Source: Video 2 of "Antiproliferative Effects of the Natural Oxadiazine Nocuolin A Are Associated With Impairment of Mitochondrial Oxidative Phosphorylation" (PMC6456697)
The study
The authors test Nocuolin A (NocA), a natural oxadiazine isolated from a cyanobacterium, on human HCT116 colon cancer cells grown as flat cultures or as multicellular spheroids, and look for how it acts.

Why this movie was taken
It is the solvent control for a companion movie of a spheroid given NocA; no NocA is present here. The solvent is DMSO (at most 0.5%). The spheroid gets solvent for 48 h, then a change of medium with solvent again for another 48 h. Spheroids were grown in ultra-low attachment wells for about 5 days beforehand. The cells carry a red nuclear label (mKate2), whose signal is used as a sign of viable cells; grey is phase contrast. IncuCyte live imaging, single panel, opening with a title card reading "Solvent Control". The methods give one image every 4 h, but the interval in this file is not stated. The printed clock ends at day 4, 0:00. Scale bar 300 µm.

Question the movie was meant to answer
How do the size, outline and red signal of an untreated spheroid behave over the filming period, as a baseline for comparison with NocA?

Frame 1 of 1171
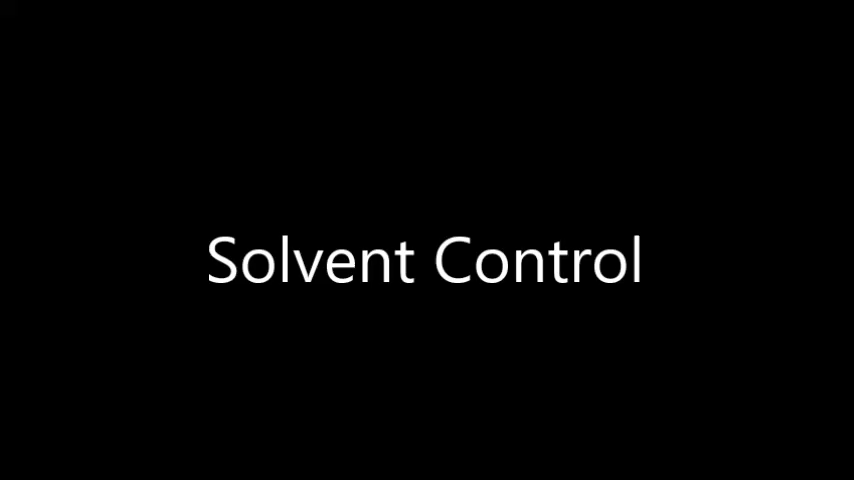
The system is a multicellular spheroid of HCT116 cells, a human colon cancer line, packed into a ball in a well whose surface gives them nothing to grip, so they hold on to one another, largely through cadherin junctions, and to the matrix they secrete. After about five days of growth, such a spheroid usually has layers: the outer cells, bathed in medium, divide, while deeper cells receive less oxygen and glucose, slow down and rely more on glycolysis. In large spheroids the centre can die. Each cell makes mKate2 in its nucleus, so the signal reflects how many living cells keep making and retaining the protein, though light loss through thick tissue and slow fluorophore maturation also affect it.

This spheroid receives only DMSO, at 0.5% or less, with one renewal of medium and solvent at 48 h. It should therefore show what growth, crowding and handling do by themselves, the baseline against which any NocA effect on size, outline or mKate2 must be judged. At low doses DMSO is usually well tolerated, so I expect continued growth.

The opening frame is only the "Solvent Control" title card; no cells are visible, so the spheroid's starting size, outline and viability cannot yet be judged.

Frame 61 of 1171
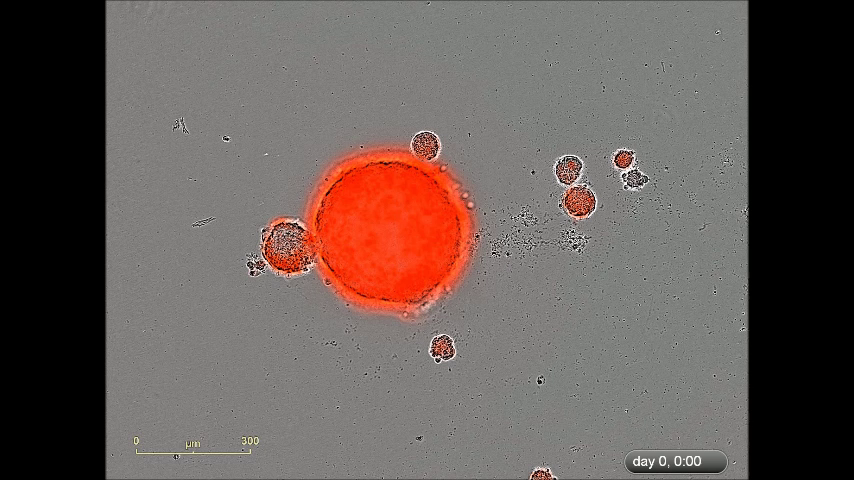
At the clock's day 0, the HCT116 cells have already built a compact, nearly circular spheroid roughly 380 µm across at its dark rim. That smooth outline suggests that cell-cell adhesion and cortical tension are pulling the mass toward the smallest surface. mKate2 is strong across the whole spheroid, so many cells at least retain the label. In other spheroids of this size, oxygen and nutrients already run low toward the middle, but this widefield signal sums cells through the depth and looks near saturation, so it cannot rule out a stressed or dying core.

Several smaller aggregates, mostly about 70 to 140 µm wide, lie around it, and the largest touches its flank. They probably formed from cells that never joined the main mass; their weaker mKate2 fits fewer stacked cells. One ragged clump nearly lacks mKate2, and granular material lies beside the spheroid, probably dead cells and remnants. Some cell loss therefore predates any effect of solvent during filming.

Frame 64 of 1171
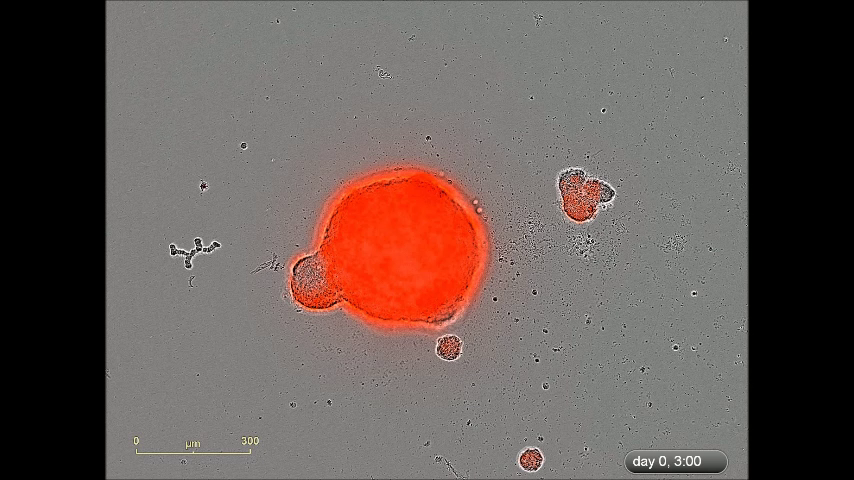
The HCT116 spheroid is gaining cells by fusing with its neighbours: within three hours the large flanking aggregate has gone from a narrow contact to a broad one with a short neck. Cadherin contacts probably zip the surfaces together while cortical tension rounds the joined mass, as in other fusing cell aggregates. Its mKate2 stays weaker than the spheroid's, so the two have not yet become one rounded body.

The small aggregate on the upper rim is no longer separate, and a blunt, mKate2-bright corner lies near its old place. It was probably absorbed, though it could have rolled over or under the spheroid. The two nearby pairs of bodies have apparently joined into one lobed cluster, with label-poor lobes probably including the ragged clump.

Loose particles are rearranged throughout the well, so fluid movement probably helped bring aggregates together. The main body is only slightly wider, and fusion can explain that without rapid division; this baseline therefore mixes growth with capture.

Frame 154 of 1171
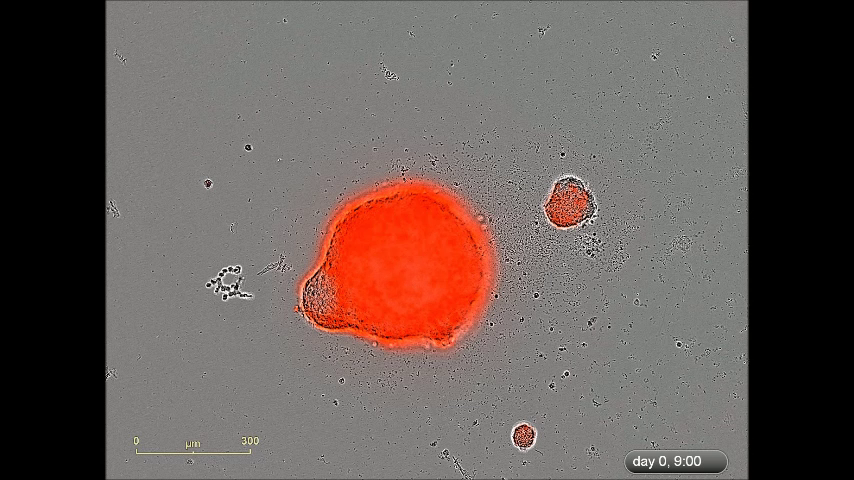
The spheroid is pulling its captured aggregates into itself, behaving like a viscous droplet. Most of the neck to the flanking aggregate filled in by 6 h, then the join changed more slowly, leaving a broad shoulder by 9 h. In other cell aggregates, this reflects new cell-cell adhesion and cortical contractility driving rearrangement, with tissue viscosity setting the pace over hours. The outermost cap still has little mKate2, so the two populations have probably not mixed much.

The small aggregate below touched the spheroid by 6 h and is no longer separate at 9 h, where a blunt corner marks its likely entry. The earlier corner on the upper rim has smoothed away, which supports absorption there too. The lobed cluster has also compacted into one body, though a pale lobe still projects at one end and label-poor cells line one side, so its own fusion is unfinished.

The main body is barely wider, so cell division adds no clear size yet. More granular material surrounds it, either shed by cells or carried there by fluid.

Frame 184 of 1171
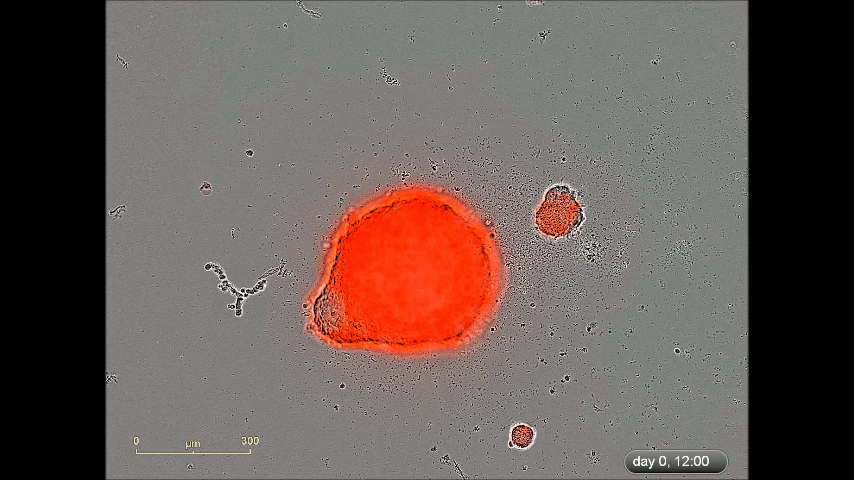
The spheroid is still rounding up as it draws in its captured cells, now with little gain in size. Between 9 and 12 h the blunt lower corner disappears into a smooth margin, as expected if the absorbed aggregate's cells spread into the surface under tension. The flanking shoulder broadens as its hollow fills, but the joined body's long axis stays near 490 µm, so this step smooths the join without pulling the tip in. The shoulder's mKate2-poor cap persists but is a little smaller, so its cells are being drawn in without clearly mixing. Weak label there could mean thinner tissue or less healthy cells.

The separate cluster keeps its mKate2-poor lobe, which stands out from the strongly labelled remainder. Living cells may be sorting weakly adhesive or dying ones outward, although incomplete fusion or rotation could explain the same lobe. The cluster is also about 40 µm nearer the spheroid, probably by drift, since no bridge of cells links them. mKate2 stays strong, with no sign of widespread loss under solvent.

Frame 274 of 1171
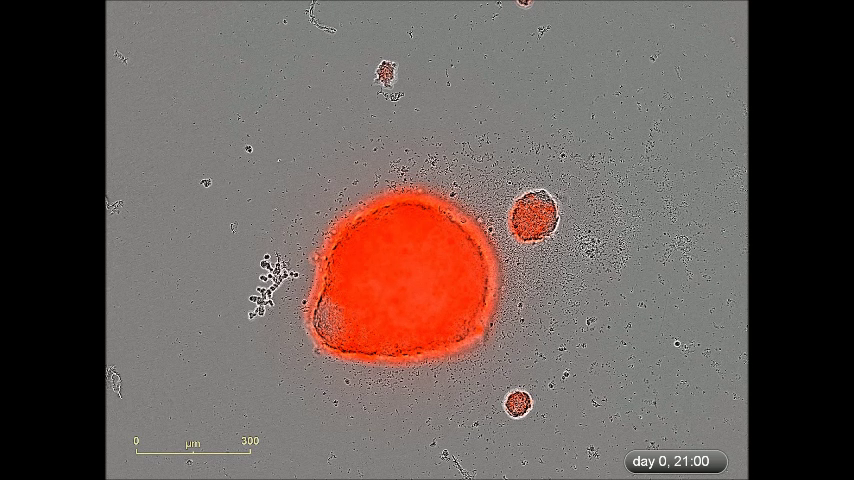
The spheroid is still relaxing toward a rounder shape, but slowly: the flanking shoulder blunts and its concave neck shallows between 12 and 21 h, while its profile area gains only about 4%. Surface tension is probably still pulling the captured cells inward against the tissue's viscosity. The mKate2-poor cap persists, so mixing remains limited.

The isolated aggregate below is enlarging, from about 58 to 64 µm, and stays round and labelled. Division of its cells is the likeliest cause, although flattening or gathering of loose cells could add to it.

The separate cluster fuses on its own: its lobe still stood out at 15 h, then merges into an almost smooth ball by 21 h, its weakly labelled cells now a thin side cap. This weakens my suggestion that living cells were expelling that lobe.

The cluster, the small aggregate below, the unlabelled beaded chain and a ragged aggregate newly in view all shift toward the spheroid. Since the unlabelled chain moves too, a curved well floor and fluid movement explain this better than attraction between cells. The chain also covers more area, probably by unfolding or picking up loose bodies. mKate2 shows no obvious loss, though saturation could hide modest changes.

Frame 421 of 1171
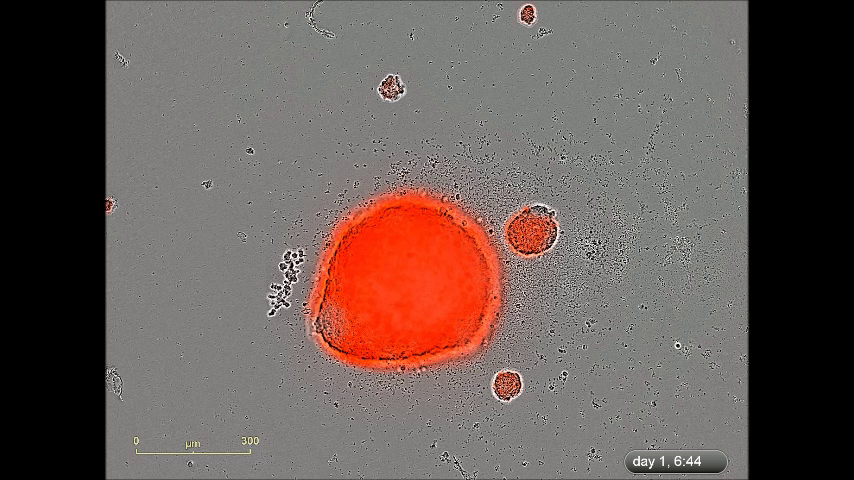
The spheroid is still creeping toward a rounder shape, with only about 2% more profile area over ten hours. The last of the hollow beside the captured shoulder flattens and the opposite lower corner softens. Most of the energy gained by fusing has probably been spent, leaving little curvature to drive cells past one another. The mKate2-poor cap shrinks only slightly, so its cells are still not mixing freely.

The lower aggregate does what the spheroid does not: it widens from about 64 to 72 µm while touching nothing. Since 9 h its volume, if round, has nearly doubled, close to the roughly 20 h doubling of flat HCT116 cultures (PMC9146796). Its cells are therefore probably dividing in solvent, helped by short diffusion distances.

The separate cluster's mKate2-poor cells form a distinct bulging cap again, with a sharper border to the labelled cells. Its fusion was therefore less complete than I said, and sorting out of weakly adhesive or dying cells is again possible, though rotation could also explain it.

The ragged aggregate compacts into a rounder body, probably as its contacts tighten. The unlabelled chain nears the spheroid, then pivots without being captured, perhaps because it lacks adhesive living cells. mKate2 remains strong, with no visible solvent toxicity.

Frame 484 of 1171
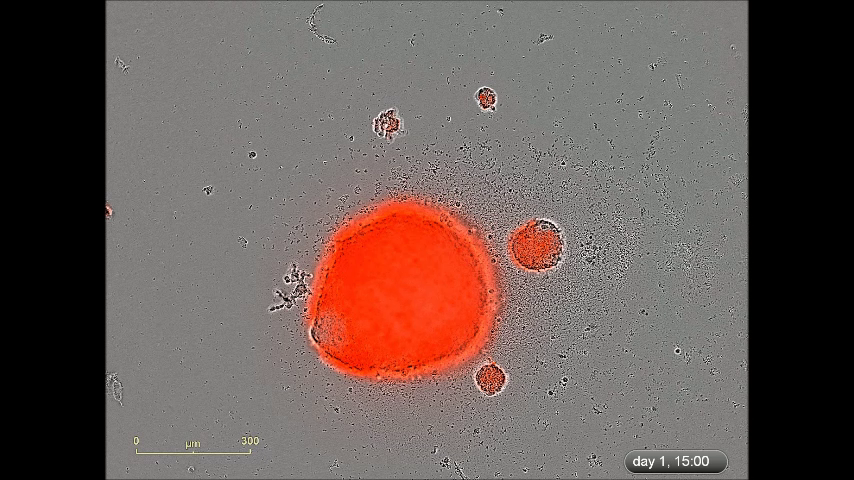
The spheroid enlarges only slowly: by 39 h its profile is about 7% larger than at 9 h, when its first captures were already joined. HCT116 cells in flat culture double in roughly 20 h, which over 39 h would have widened a freely proliferating ball by more than half. Other HCT116 spheroids near 0.5 mm take about 48 h (PMC9146796), and in colon cancer spheroids above 300 µm dividing cells lie mainly in the outer layer (PMC5352092). Slow growth limited by oxygen, nutrients and cell loss would fit here, though flattening could also enlarge the profile. mKate2 stays strong, and the captured mKate2-poor cap persists as a small patch in the flank.

Around it, aggregates keep gathering. The lower one, now about 75 µm across, closes on the spheroid and by 12 h on day 1 has a small labelled tuft on its facing side, perhaps a loosely held cell, but fusion is not evident. The unlabelled chain folds into a clump that reaches the spheroid's edge without being absorbed.

The ragged aggregate is lobed again, so the compaction I described did not last; its cells probably adhere weakly. The separate cluster's pale cap shrinks, so outward sorting again looks less likely, though rotation remains possible.

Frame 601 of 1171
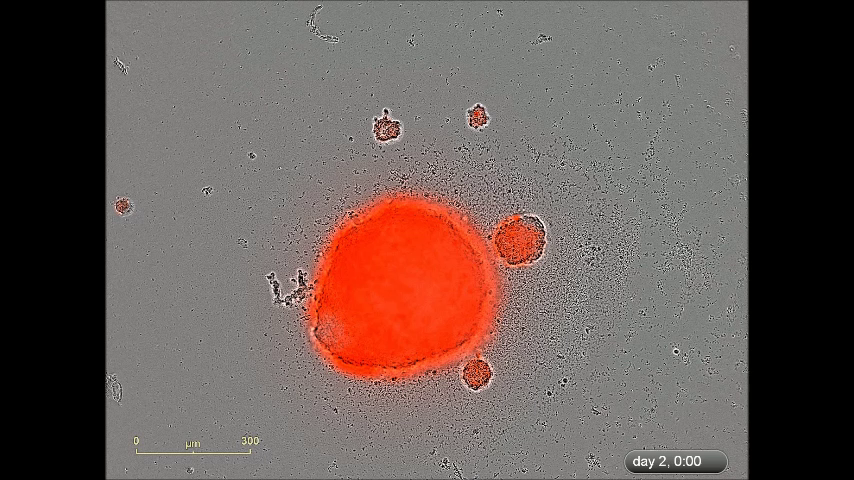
The spheroid is enlarging too slowly to measure over a few hours: its profile gains about 2% in the nine hours to 48 h, close to the tracing error, but about 10% since 12 h, without any clear capture between. Slow net growth is the likeliest reason, with flattening as the alternative. It is still finishing its earlier fusion. The captured mKate2-poor patch shrinks and its protruding edge sinks into the flank, either because labelled cells are spreading around it or because the tissue there is thickening.

New mergers are being set up. The separate cluster moves about 40 µm inward until it almost meets the spheroid's margin, without a visible bridge of cells. The lower aggregate, about 76 µm across and no longer enlarging clearly, extends its labelled tuft to the margin, perhaps a first adhesive contact.

Farther out, a labelled aggregate from the edge of the field drifts fully into view, while the small round one becomes irregular, suggesting loosening contacts. The unlabelled chain refolds beside the spheroid, still not absorbed. mKate2 remains strong through 48 h of solvent, with no effect of the medium change yet evident.

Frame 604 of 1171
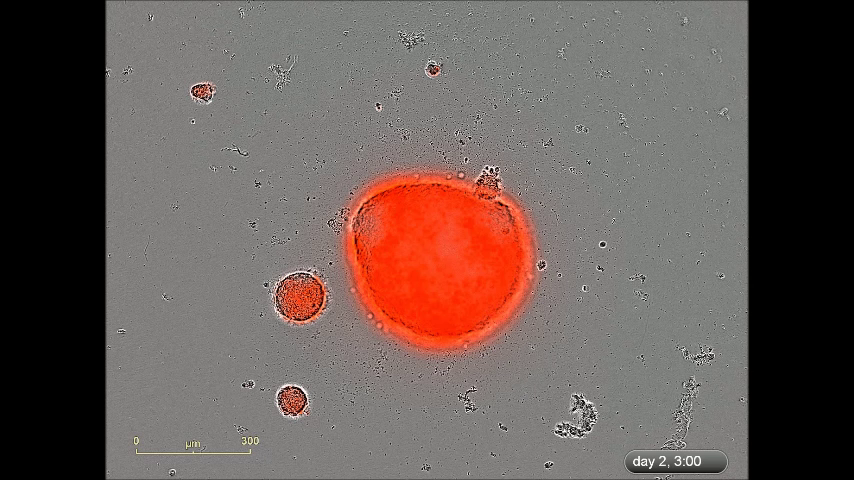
The medium exchange at 48 h has probably now taken place, and the spheroid comes through it intact. The surrounding bodies are abruptly rearranged and the dense granular halo is largely gone, as expected when fluid flow carries off loosely held dead cells and remnants. The spheroid's cells stay joined, so their adhesions withstand that handling. Its profile is about 7% smaller, most simply because it has rotated and shows another side; slight compaction or shrinkage in fresh medium is also possible.

Two aggregates matching the near-touching cluster and the tufted lower one in size, about 126 and 76 µm, now lie well clear of the spheroid. My suggested first adhesive contact was therefore weak or never formed. A ragged, weakly labelled aggregate now overlaps the upper rim, probably washed there; fusion is not yet shown.

mKate2-poor patches appear at two shoulders. One may be the captured patch turned to a new position, so they need not mean new cell loss. Small round bodies along the rim may be loosened cells, or cells that never joined; such non-integrating cells also border other HCT116 spheroids (PMC5773514). mKate2 stays strong, with no visible acute toxicity three hours after the 48 h mark.

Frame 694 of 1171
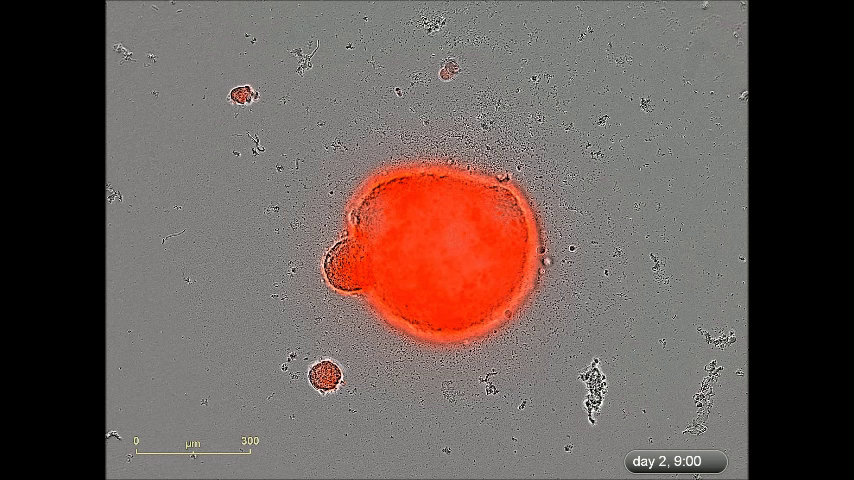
The spheroid has resumed growing by capture. The aggregate flung clear around the 48 h exchange drifts back, comes almost into contact by 6 h on day 2, and is still a distinct ball, about 130 µm wide, at 6:44. By 9 h it is a broad bud on the flank, and the dark margin between them is gone. Cadherin contacts probably spread rapidly once the surfaces met, so these cells are still adhesive after more than two days in solvent. Some overlap above or below the spheroid could exaggerate how far they have merged.

The ragged aggregate on the upper rim has flattened by 6 h and leaves only a small remnant by 9 h; its cells were probably absorbed, though they could have rolled out of view. The lower aggregate and debris also move inward, and the granular halo regains about its earlier density by 9 h, too fast for much new cell death, so passive settling probably supplies most of it. Above, a small aggregate becomes paler and two-lobed, perhaps from loosening or cell death.

The main body barely widens, the mKate2-poor shoulder patches persist, and mKate2 stays strong elsewhere, with no visible solvent toxicity.

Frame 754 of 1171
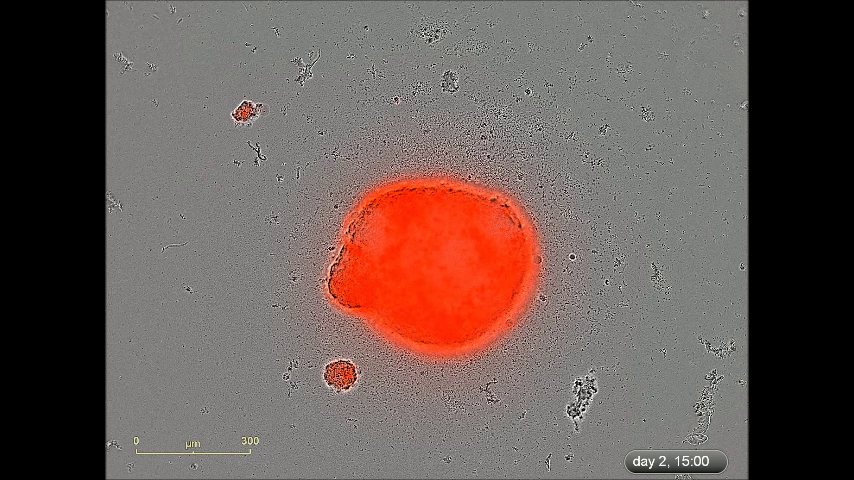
The spheroid is drawing the captured aggregate in, which confirms true fusion rather than overlap. Between 9 and 12 h the cleft on the bud's upper side fills to a straight slope, and by 15 h the bud is a low shoulder, although the joined body shortens by only about 10 µm. The join therefore fills in mostly from the sides rather than by retraction of the tip. The lower notch is still concave, so the aggregate is merging unevenly, perhaps because contact spread first along one side. Cortical tension and new adhesions probably drive this, as in the day 0 fusion. mKate2 strengthens in the bud, most likely because its cells now stack into thicker tissue.

The small two-lobed aggregate above takes another course: it is still labelled at 12 h, but by 15 h only a pale granular clump with no detectable mKate2 remains. Its cells probably died and released or lost the protein, so small aggregates can fail even in solvent alone. The main spheroid keeps its size and strong label, and the lower aggregate, still separate, ends closer to it.

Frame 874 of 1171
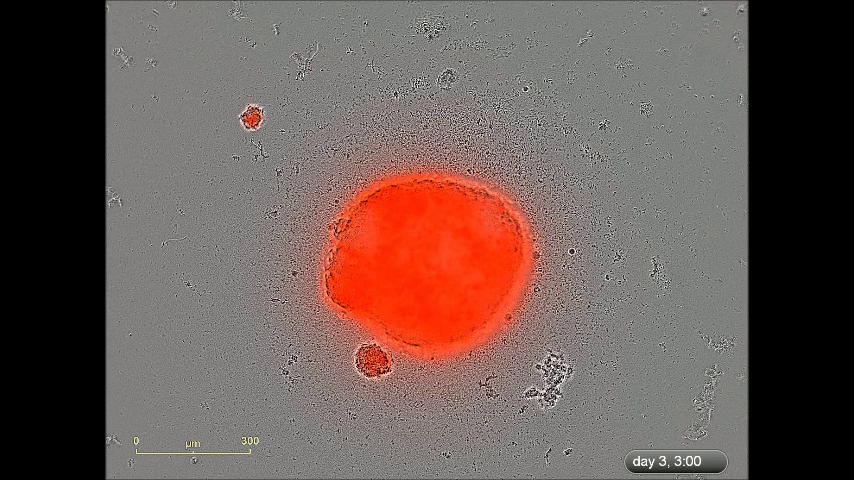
The spheroid keeps absorbing its captured aggregate, but slowly: over 12 h the lower notch shallows toward a straight slope and the flank above fills out, turning the shoulder into a low corner. Cortical tension is probably still rounding the mass, against less remaining curvature than during the quick first merger. Its long axis stays near 530 µm at the dark rim while its short axis grows by about 20 µm, to 440 µm, so its profile gains about 5%. Rounding alone would not enlarge the profile, so slow growth is likely, unless the spheroid is flattening. mKate2 remains strong, and its weak shoulder patches persist without spreading.

The lower aggregate moves about 90 µm, fastest before 21 h, and by 3 h on day 3 lies almost against the spheroid. Its dark margin is still complete, so adhesion is not shown. It widens from roughly 80 to 87 µm, continuing its increase from day 0, probably because its better-supplied cells divide, though flattening or focus could contribute.

The small labelled aggregate farther out becomes more compact, while the unlabelled clump drifts inward and refolds. The granular halo stays dense, consistent with continued shedding or settling remnants, even in solvent alone.

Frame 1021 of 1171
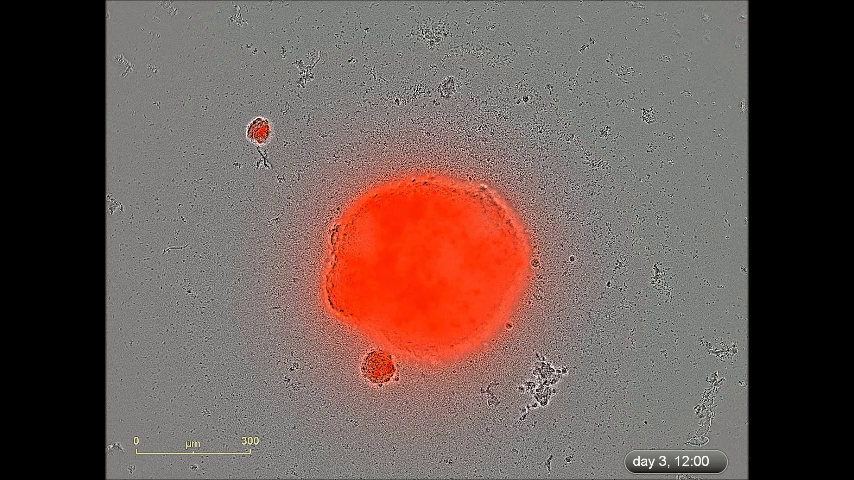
The spheroid holds its size while slowly remodelling its surface: from 3 to 12 h on day 3 its profile gains about 1%, within tracing error, and its long axis stays near 530 µm at the dark rim. The notch beside the captured aggregate keeps straightening as tension probably rounds the mass. The opposite flank, however, becomes blunter and more angular by 9 to 12 h, which uniform rounding does not explain; uneven cell rearrangement or a slight roll could. A roll or focus change would also fit the blurring of the lower rim. Small round bodies on one upper shoulder may be cells loosening or dying.

The lower aggregate closes the last gap and appears to touch by 9 h, but remains a distinct ball at 12 h, so adhesion is at most beginning. It stays at 87 to 89 µm, so its enlargement has paused but not reversed. Cells pressed against the spheroid may now divide less or be lost as fast as they form. The outer aggregate drifts about 40 µm inward, its mKate2 now confined to one side, perhaps beside dying cells. The spheroid's own label stays strong.

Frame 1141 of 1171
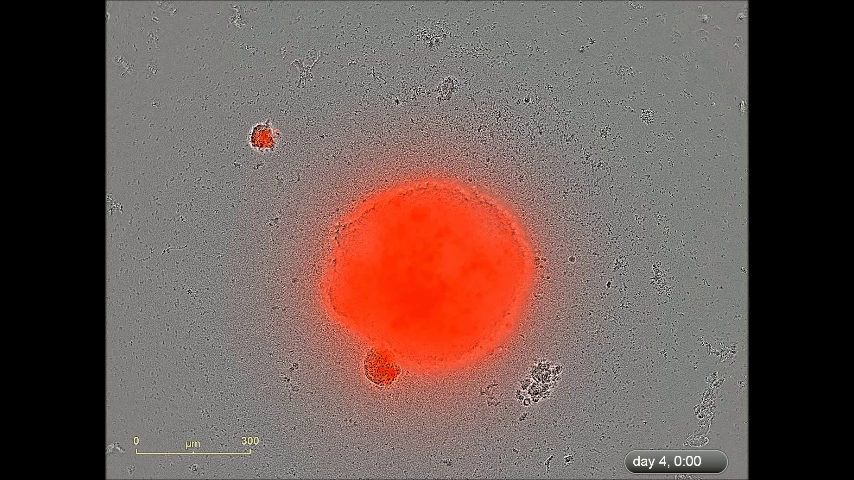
The spheroid reaches day 4 intact and strongly labelled, still reshaping slowly. The captured shoulder remains a low corner with an almost straight lower flank, so most of the curvature driving its fusion is spent. By 21 h on day 3 its short axis is about 15 to 20 µm longer than at 12 h, but its rim has also blurred. That could mean slight growth or thickening at the edge, or only a focus change, so proliferation cannot be read from this interval alone.

The lower aggregate presses closer and its upper edge now meets or overlaps the spheroid's margin, yet about 15 h after apparent contact it remains a distinct ball. The aggregate captured on day 2 became a broad bud within 3 h, so this one probably adheres less well; its earlier enlargement argues against its being simply dead. Its mKate2 looks strongest on the side facing the spheroid, where the spheroid's widening glow adds to it, so this need not mean that its outer cells are dying. The distant aggregate grows more ragged with patchy label, so some small aggregates still seem to deteriorate in solvent while the spheroid persists.

